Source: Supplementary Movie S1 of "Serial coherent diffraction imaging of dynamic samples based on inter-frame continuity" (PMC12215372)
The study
The authors develop serialCDI, an algorithm that computes images of a changing sample from successive far-field diffraction patterns, using similarity between frames as a constraint.

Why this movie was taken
It is the first experiment on a living sample. Swimming euglenids (typically 10-40 µm; species and strain not given), unlabelled, are in a chamber about 300 µm deep, lit by a 518.6 nm plane wave, with 10× magnification. Text: 150 patterns at 100 fps, 5.43 ms exposure; a figure of these data uses 1 s intervals, so real timing is unsure. No clock, only a frame number. Left: 3D positions of two euglenids in µm, colour is time, +Z is the light direction. Middle columns: HIO (standard algorithm), serialCDI with binary mask D(r), serialCDI with continuous similarity S(r); top row apparently amplitude, bottom phase (rows unlabelled). Right: "Second euglenid", apparently refocused by simulated propagation, above the diffraction pattern. No scale bar on the images.

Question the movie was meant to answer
How do the euglenids move in three dimensions, and how do the three reconstructions compare?

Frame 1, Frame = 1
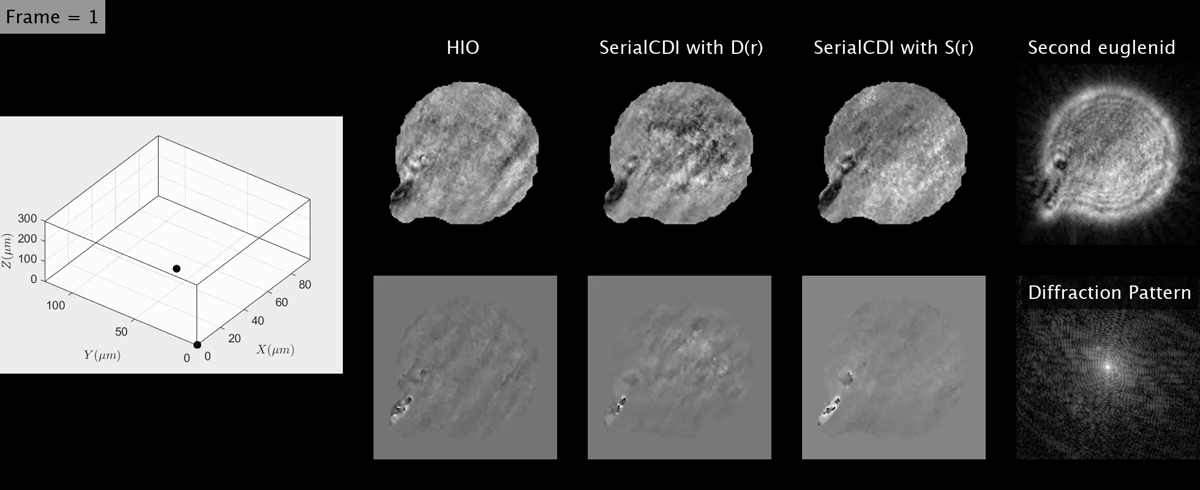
Euglenids are single-celled flagellates. In well-studied species, a flagellum emerging from an anterior pocket pulls the cell along as it spins, so the path is a helix. The body is wrapped in a pellicle of interlocking protein strips over microtubules, which can hold a streamlined shape or slide to let the cell bend and round up. With no label, contrast comes from the cell itself: pigments and scattering weaken the light, while dense contents, such as plastids or paramylon storage granules where present, delay it. The experiment asks how two such cells travel through a 300 µm deep chamber, and whether similarity between successive patterns lets serialCDI recover them better than HIO.

At this moment one cell, at the edge of the illuminated field, is elongated, with a dark body and abrupt phase changes that suggest dense, uneven contents, although phase wrapping may exaggerate them. Its stretched outline fits a swimming posture, but one frame cannot show motion. The second euglenid appears just beyond its inner end as a blurred ring that sharpens after refocusing into a compact dark spot about 10 µm across. It may therefore be pointing along the light axis and seen end-on, though a small or rounded cell would look the same. It lies at another depth, and the plot suggests most of their separation is along Z. The first cell stands out most cleanly with S(r). No flagellum is resolved, so heading and beat remain unknown.

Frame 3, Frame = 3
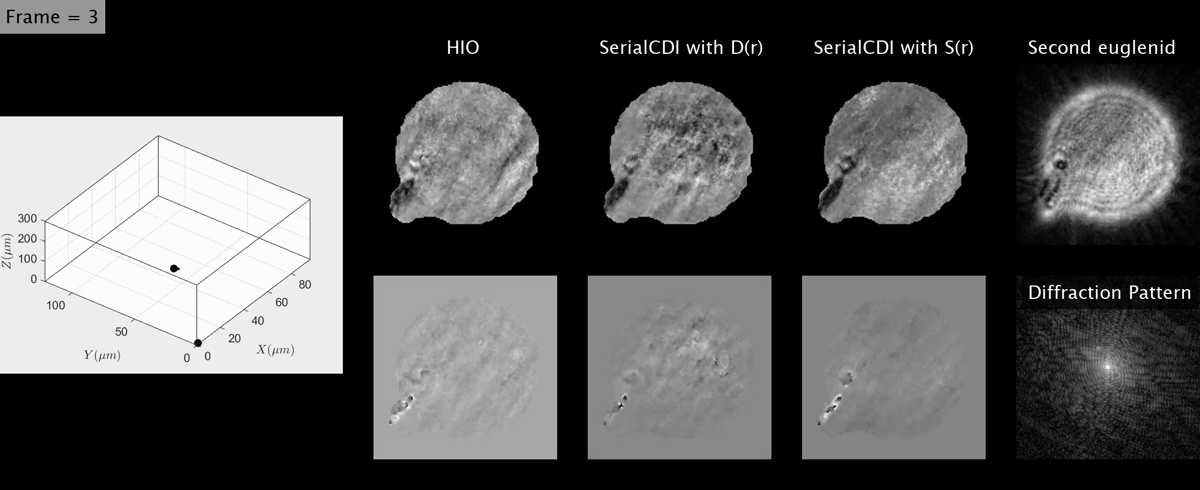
Both euglenids have barely moved, though the plotted tracks have started to lengthen. The second cell shifts in the same direction over both steps, by roughly 2 µm as projected in the plot, and the first shifts less. The size of this step bears on the uncertain timing. *Euglena* typically swims at tens to about a hundred µm/s, so 2 µm would fit ordinary swimming if the frames are 10 ms apart, but a nearly stalled cell if they are 1 s apart. Two steps cannot settle this.

The first cell keeps its elongated outline, with no sign of rounding up or bending, so its pellicle is probably holding a streamlined shape. Inside it, the strong phase spots rearrange into a more row-like pattern in all three reconstructions. The cell may be rolling and presenting its dense contents differently, but phase wrapping could turn a slight tilt into the same change. The overall brightening of the HIO phase is a reconstruction offset, not a cellular response.

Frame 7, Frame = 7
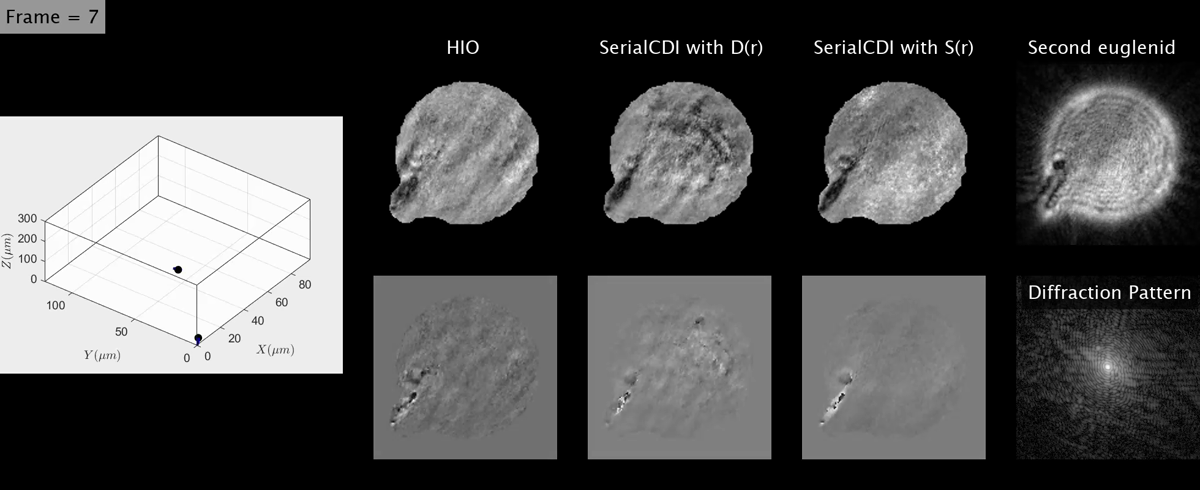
The first euglenid is now advancing slowly, nearly along its long axis, as expected of a cell drawn forward by a flagellum at one end, although none is resolved. Its dark body and row of phase spots reach slightly further into the field, and its plotted position has moved visibly. That shift could be about 5 µm sideways or some 20-30 µm along Z, because one projection cannot separate them. The second cell turns back in the plot, retracing its first steps and then passing its starting point by a few µm as projected, while after refocusing it stays a compact spot. Such a small reversal would suit a cell wobbling as it swims towards or away from the viewer, but position noise could also produce it.

The first cell's internal pattern changes gradually, and its outline stays elongated. *Euglena* typically rolls about once or twice per second, so 10 ms frames would capture only a small turn each, whereas 1 s frames should scramble the pattern. This favours the 100 fps timing if the cell is swimming normally; a sluggish cell would also look continuous.

S(r) keeps the surrounding water smoothest, while D(r) retains mottling and HIO's phase background fluctuates.

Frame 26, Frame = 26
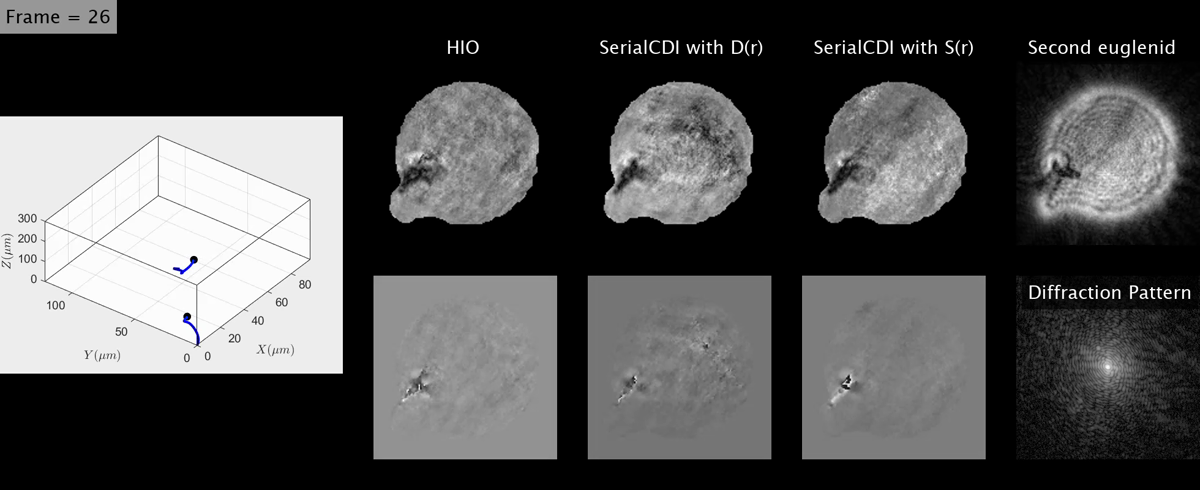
The second euglenid swings from an almost end-on view into the image plane. After refocusing it remains a compact spot about 12 µm across until about frame 8, then draws out to roughly 30 µm while its projected axis sweeps from near upright to almost crosswise. Because it lengthens and turns together, a stiff cell tipping away from the light axis explains this better than a pellicle stretching it, though its overlap with the first cell blurs its outline. Its plotted path nearly stalls as it tips, then sets off in a new direction. Flagellar steering or a swing of a helical path could do this.

The first cell clears the edge of the field and its plotted path bends into an arc. Its axis steepens slightly until about frame 17, then leans over by some 20°. Its long profile also shortens, mainly because the second cell's blurred image no longer lies end to end with it; the body left behind is still a narrow spindle, so rounding up by sliding pellicle strips (metaboly) is unlikely. It moves about 15 µm sideways, or about 75 µm/s at 100 fps, ordinary for *Euglena*.

HIO merges the crossing cells into a compact, branched patch, whereas S(r) amplitude keeps the first cell's spindle.

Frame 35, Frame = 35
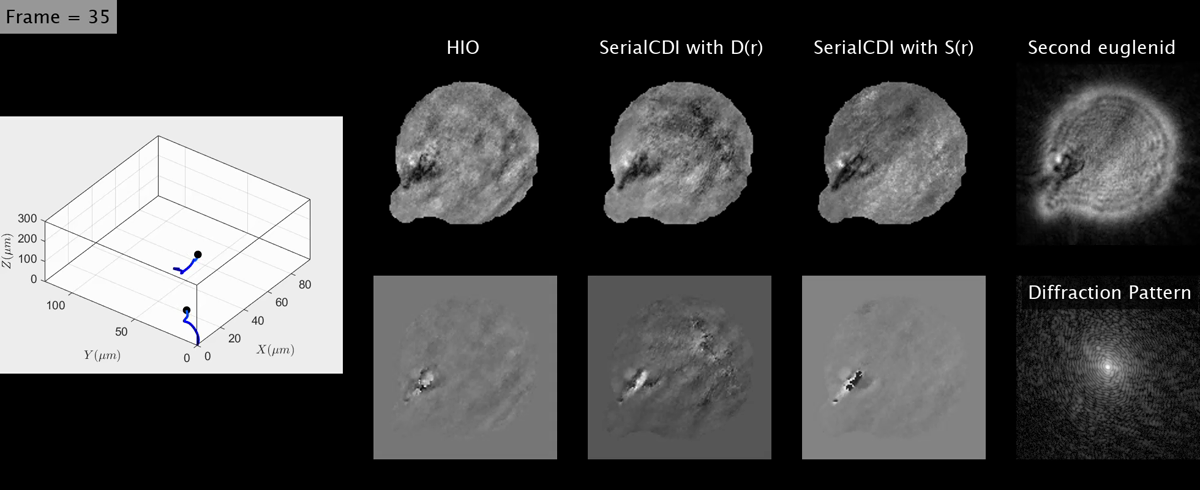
The first euglenid stops leaning and begins to steepen again, with its plotted path kinking and then climbing, while the second continues roughly along the course it had just taken. The first cell's axis reaches its lowest slope near frame 33 and then reverses. Its body stays a narrow spindle in both serialCDI reconstructions, so a fairly stiff cell is swinging as a whole. A rocking helical swimmer would do this, as would a flagellar steering stroke; one reversal cannot separate them. If sideways, the first moves roughly 6 µm and the second 4 µm; any Z component could make the distances larger.

HIO still shows a compact patch, probably the two overlapping cells merged, so rounding is not supported. A bright spot stands out beside the body in all three amplitudes and in the refocused view. It holds its place while the cell advances, so it is more likely a separate refractile object than light focused by the cell.

D(r) retains a grainy phase patch in open water, probably an artefact because the other methods largely lack it.

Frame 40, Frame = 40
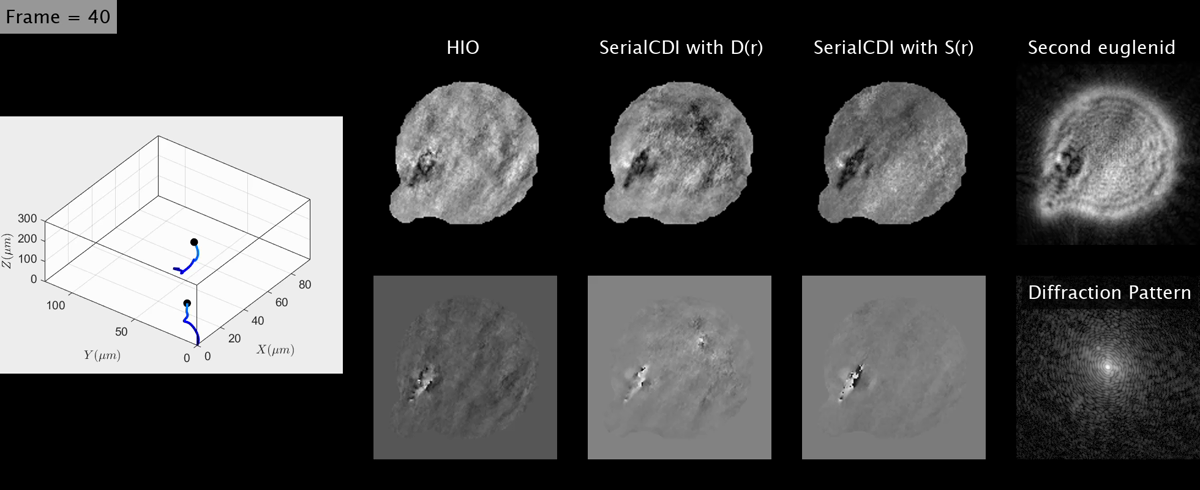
The first euglenid turns its body while staying long and narrow. By the end its axis is roughly 10° steeper than before in both serialCDI reconstructions, and HIO's compact patch has lengthened along a similar line. That agreement points to a swing of the whole cell, probably flagellar steering or part of a helical turn, rather than rounding by sliding pellicle strips. The bright spot beside it dims a little but does not move with the cell, which still fits a separate object.

Both plotted paths now climb steeply, the second cell's bending upward and covering more ground. Its step is about 12 µm if sideways, or roughly 60 µm if along Z. Over five frames at 100 fps, those imply some 240 or 1,200 µm/s, above typical *Euglena* speeds, so my earlier preference for 100 fps is weakened, unless the depth estimates are noisy. The parallel climb could also reflect shared flow or a common depth error.

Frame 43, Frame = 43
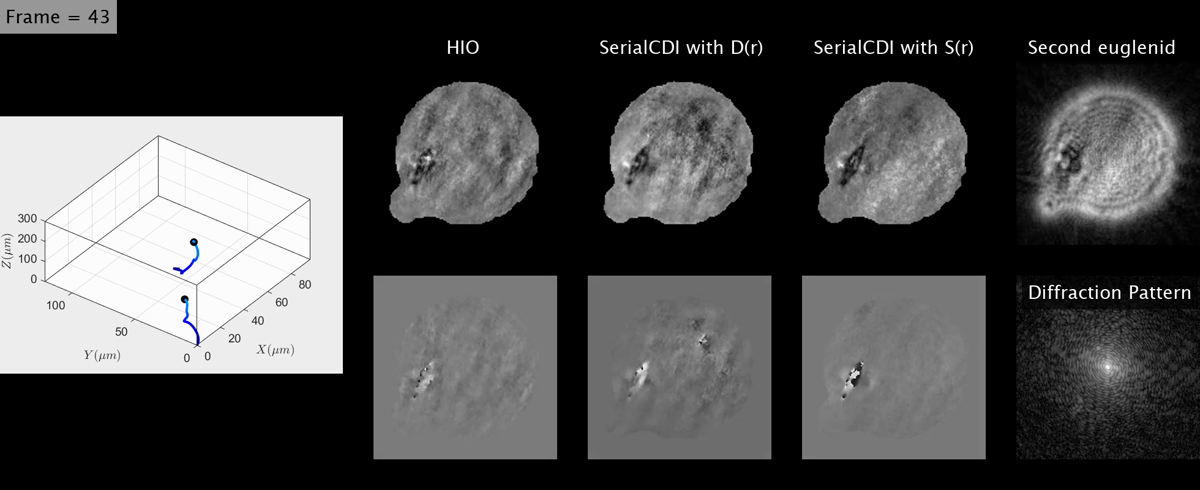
The second euglenid's climb stalls while the first keeps moving slowly, so shared flow or a common depth error now explains their earlier parallel rise less well. The second cell's plotted position hardly changes, whereas the first advances roughly 3 µm if sideways, or about 20 µm if along Z. The second may have paused between pulls of its flagellum, although motion along the plot's viewing direction would be hidden and a noisy depth estimate could have exaggerated its previous jump.

The first cell stays slender, with its axis largely held, so it is not visibly rounding up. Its dark body breaks into darker margins around a paler middle, clearest with S(r). Probably the cell is rolling and presenting its dense contents differently, or drifting in depth and changing focus. The bright spot beside it keeps its place, so it reports little about the cell's tilt or depth.

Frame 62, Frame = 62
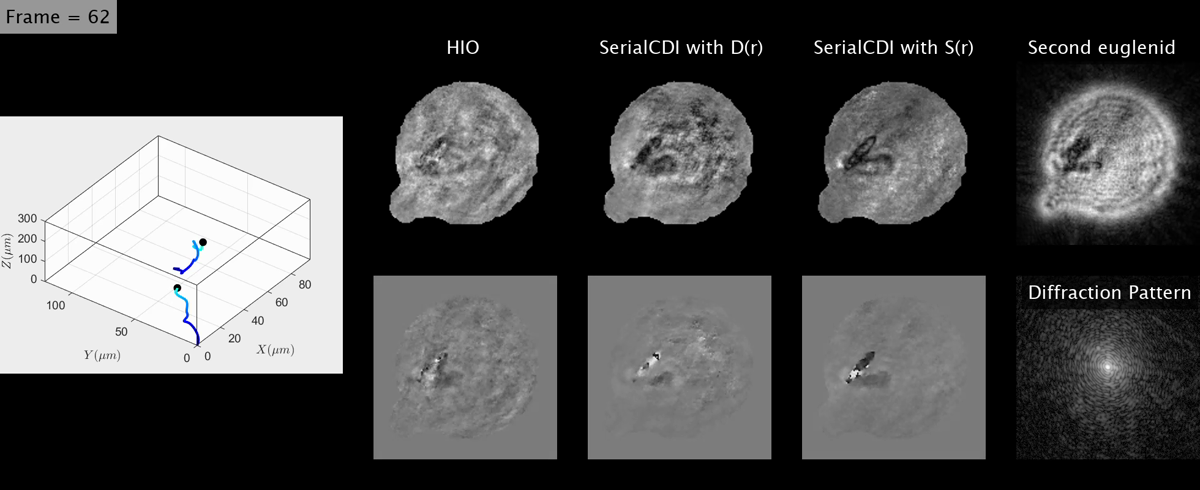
The two euglenids now separate in projection. From about halfway through, a second curved form draws out beside the slender first cell, seen with S(r), D(r) and in the refocused view. It is probably the second cell emerging from overlap: its track backs down, then turns aside and rises as the form appears. Its smooth, weak phase patch, unlike the first cell's sharp spots, fits an out-of-focus body. The turn must include several µm of sideways travel, since Z alone cannot shift the plotted point horizontally, so it is more than depth error. It could be flagellar steering or part of a helix.

The first cell advances early, then slows while tilting to a more oblique axis, reached near frame 61. That is its second such lean, about 28 frames after the one near frame 33, so the rocking begins to look rhythmic, as in a cell rolling along a helical path. Its pellicle still holds a narrow spindle. Dark margins around the paler middle persist, so they look less like the passing effect of a roll that I suggested earlier.

HIO's fringes blur the two bodies together; S(r) separates them most clearly.

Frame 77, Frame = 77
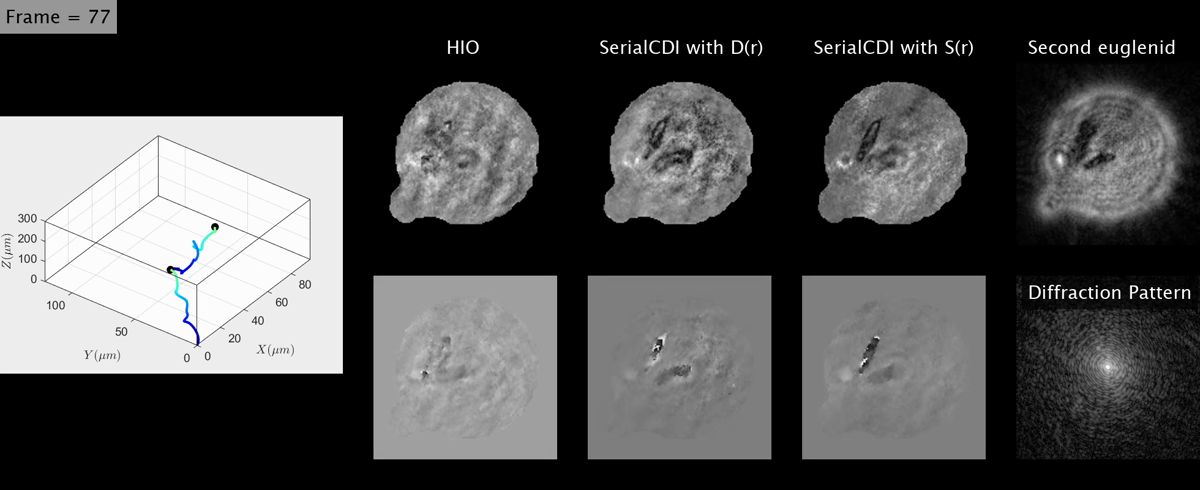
The two euglenids draw further apart, and the first cell swings while swimming. Its slender body rotates by some 15° to a steeper axis and shifts forward, as its plotted path climbs throughout. This is its third steep swing, about 30 frames after the one near frame 47, itself some 30 frames after the first near frame 17. Such even rocking of a narrow, unbending body favours helical swimming over separate steering turns. The second cell travels aside early, then almost stops in the plot. After refocusing it ends as a shorter, distinct dark body, consistent with its emergence from overlap; foreshortening could make it look short.

Each cell covers roughly 17 µm sideways, or about 115 µm/s at 100 fps, which suits ordinary *Euglena* swimming (about 110 µm/s for *E. gracilis* in a survey of published speeds, PMC6634970); at 1 s spacing both would be sluggish.

The bright spot stays in place as the body moves off, confirming it as a separate object. HIO fragments the first cell, S(r) preserves its spindle best, and D(r) now shows the second cell's phase more strongly.

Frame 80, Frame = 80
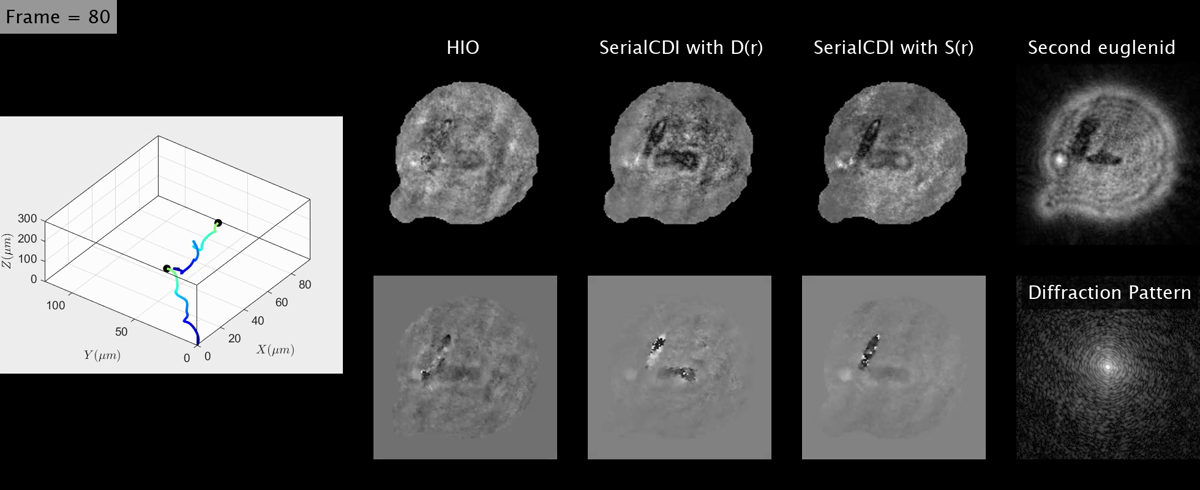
The second euglenid now swings its body round while still moving forward. Between pulling clear of the first cell and the latest frame, its axis turns by some 20-30°, from oblique to almost crosswise. The refocused view and all three phase reconstructions agree on this, so it is probably a real turn of the cell. The refocused body stays narrow and does not round up, which favours flagellar steering or part of a helical swing over pellicle deformation. At 100 fps the turn would be fast for ordinary rolling, although a cell tilted toward the light axis can swing quickly in projection.

Its plotted position shifts about 4 µm if sideways, so its near-stop was brief; the first cell barely moves and largely holds its axis. The first cell's paler middle darkens in both serialCDI amplitudes, so a roll or change of focus is possible again.

D(r) gives the second cell sharp phase spots that HIO and S(r) lack, so they may be artefacts rather than dense contents.

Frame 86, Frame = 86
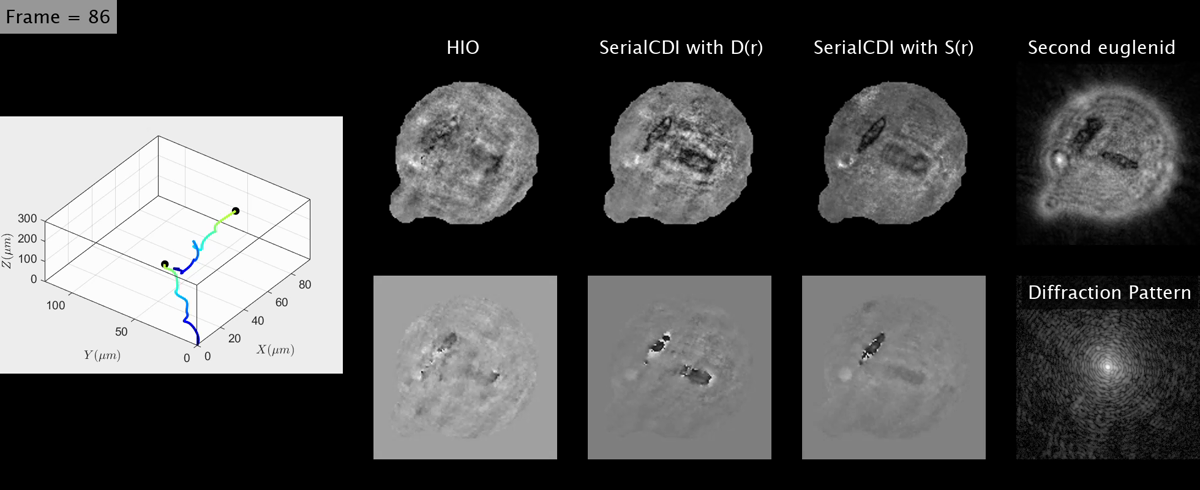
The second euglenid is now swimming steadily along its own long axis, away from the first cell. Its refocused body travels roughly a third to a half of its length and tilts past crosswise, so forward thrust and turning continue together, as in a helical path or flagellar steering. The end facing away is therefore probably anterior, although no flagellum is resolved. The sideways travel appears in every view, so depth error cannot explain it. The plot gives about 15 µm, or some 250 µm/s at 100 fps. That is fast for *Euglena*, whereas 1 s spacing would make it sluggish, so timing stays unsettled.

The first cell creeps toward its far end and leans slightly more obliquely, still spindle-shaped. Its paler middle returns with S(r), so the darkening was temporary, fitting roll or focus change.

HIO now also shows phase spots at the second cell's leading end, so D(r)'s spots may not be wholly artefact as I suggested; S(r) may be smoothing them away.

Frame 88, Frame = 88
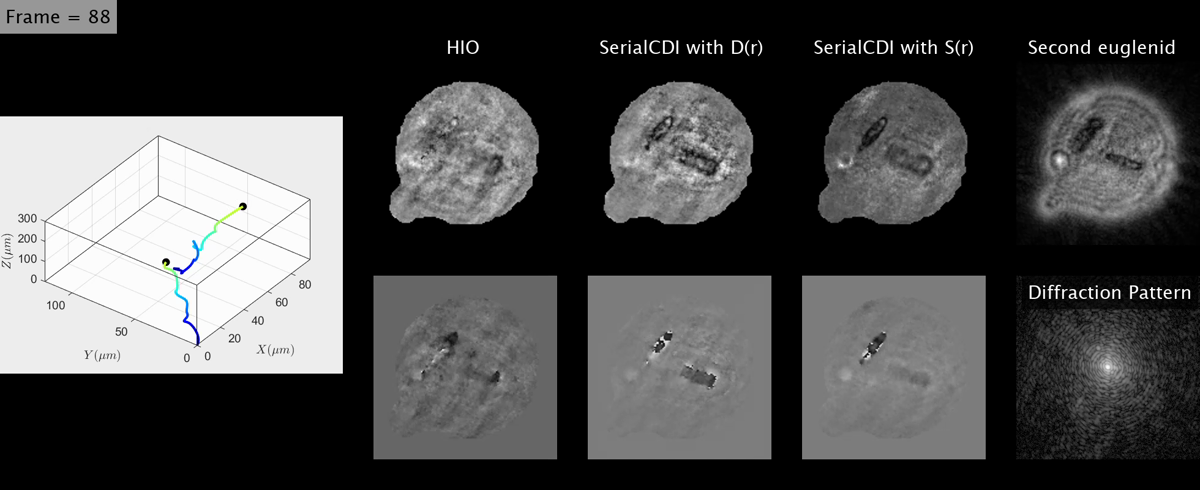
The second euglenid keeps swimming straight along its long axis, its turn apparently paused. Its plotted position advances by two nearly equal steps, about 6 µm in total if mostly along X, and the refocused body moves by a small fraction of its length with little change of tilt. At this scale drag stops a cell almost at once, so even steps imply sustained thrust, probably from the unresolved flagellum, unless flow carries the cell. The pace matches the preceding stretch, making a single noisy position estimate less likely. It still means roughly 300 µm/s at 100 fps or 3 µm/s at 1 s spacing, so timing remains open.

The first cell barely creeps forward and keeps its spindle shape and lean. Its paler middle is clear in both serialCDI amplitudes, perhaps through a slight roll or focus change.

HIO's phase spots persist at the second cell's leading end, supporting a real dense or refractile feature there, which S(r) largely smooths away.

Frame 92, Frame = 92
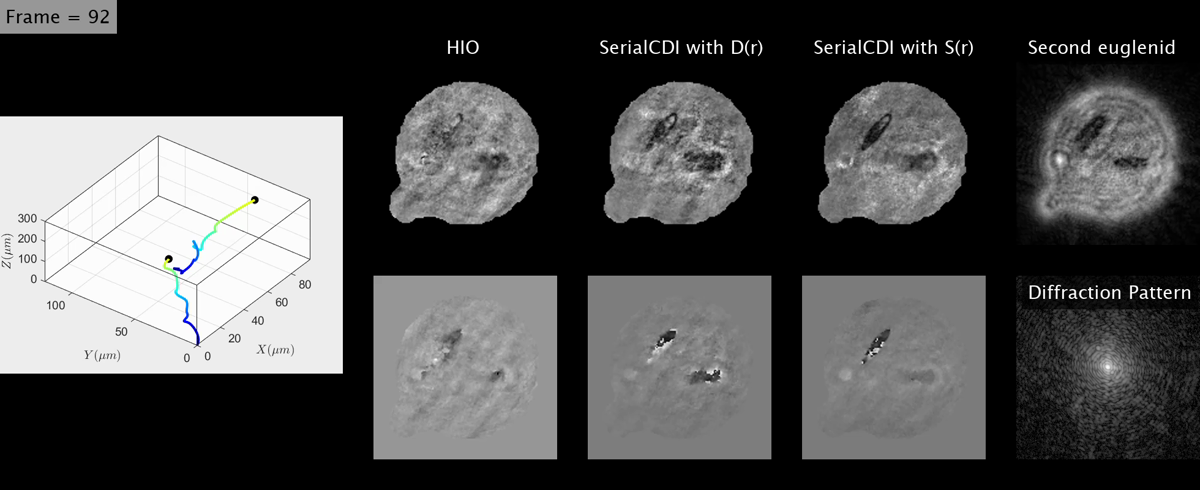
The second euglenid keeps swimming forward while its body swings back, reversing its earlier turn. After refocusing, its axis goes from tilted past crosswise to nearly crosswise, and its body advances by about a fifth of its length. A swing one way, a pause, then a swing back is what a body wobbling around a helical path would show in projection, so I now favour helical swimming over a single steering turn. A full cycle is not yet visible, and two opposite flagellar corrections would look similar. Its track extends fairly evenly by about 10 µm if along X, so thrust seems sustained; timing remains open.

The first cell inches forward, still spindle-shaped. Its paler middle now appears in HIO amplitude too, so it is unlikely to be a product of serialCDI's frame-to-frame constraint.

D(r)'s phase spots return at the second cell's leading half, where HIO keeps a dark spot, but their changing pattern is not reliable internal structure.

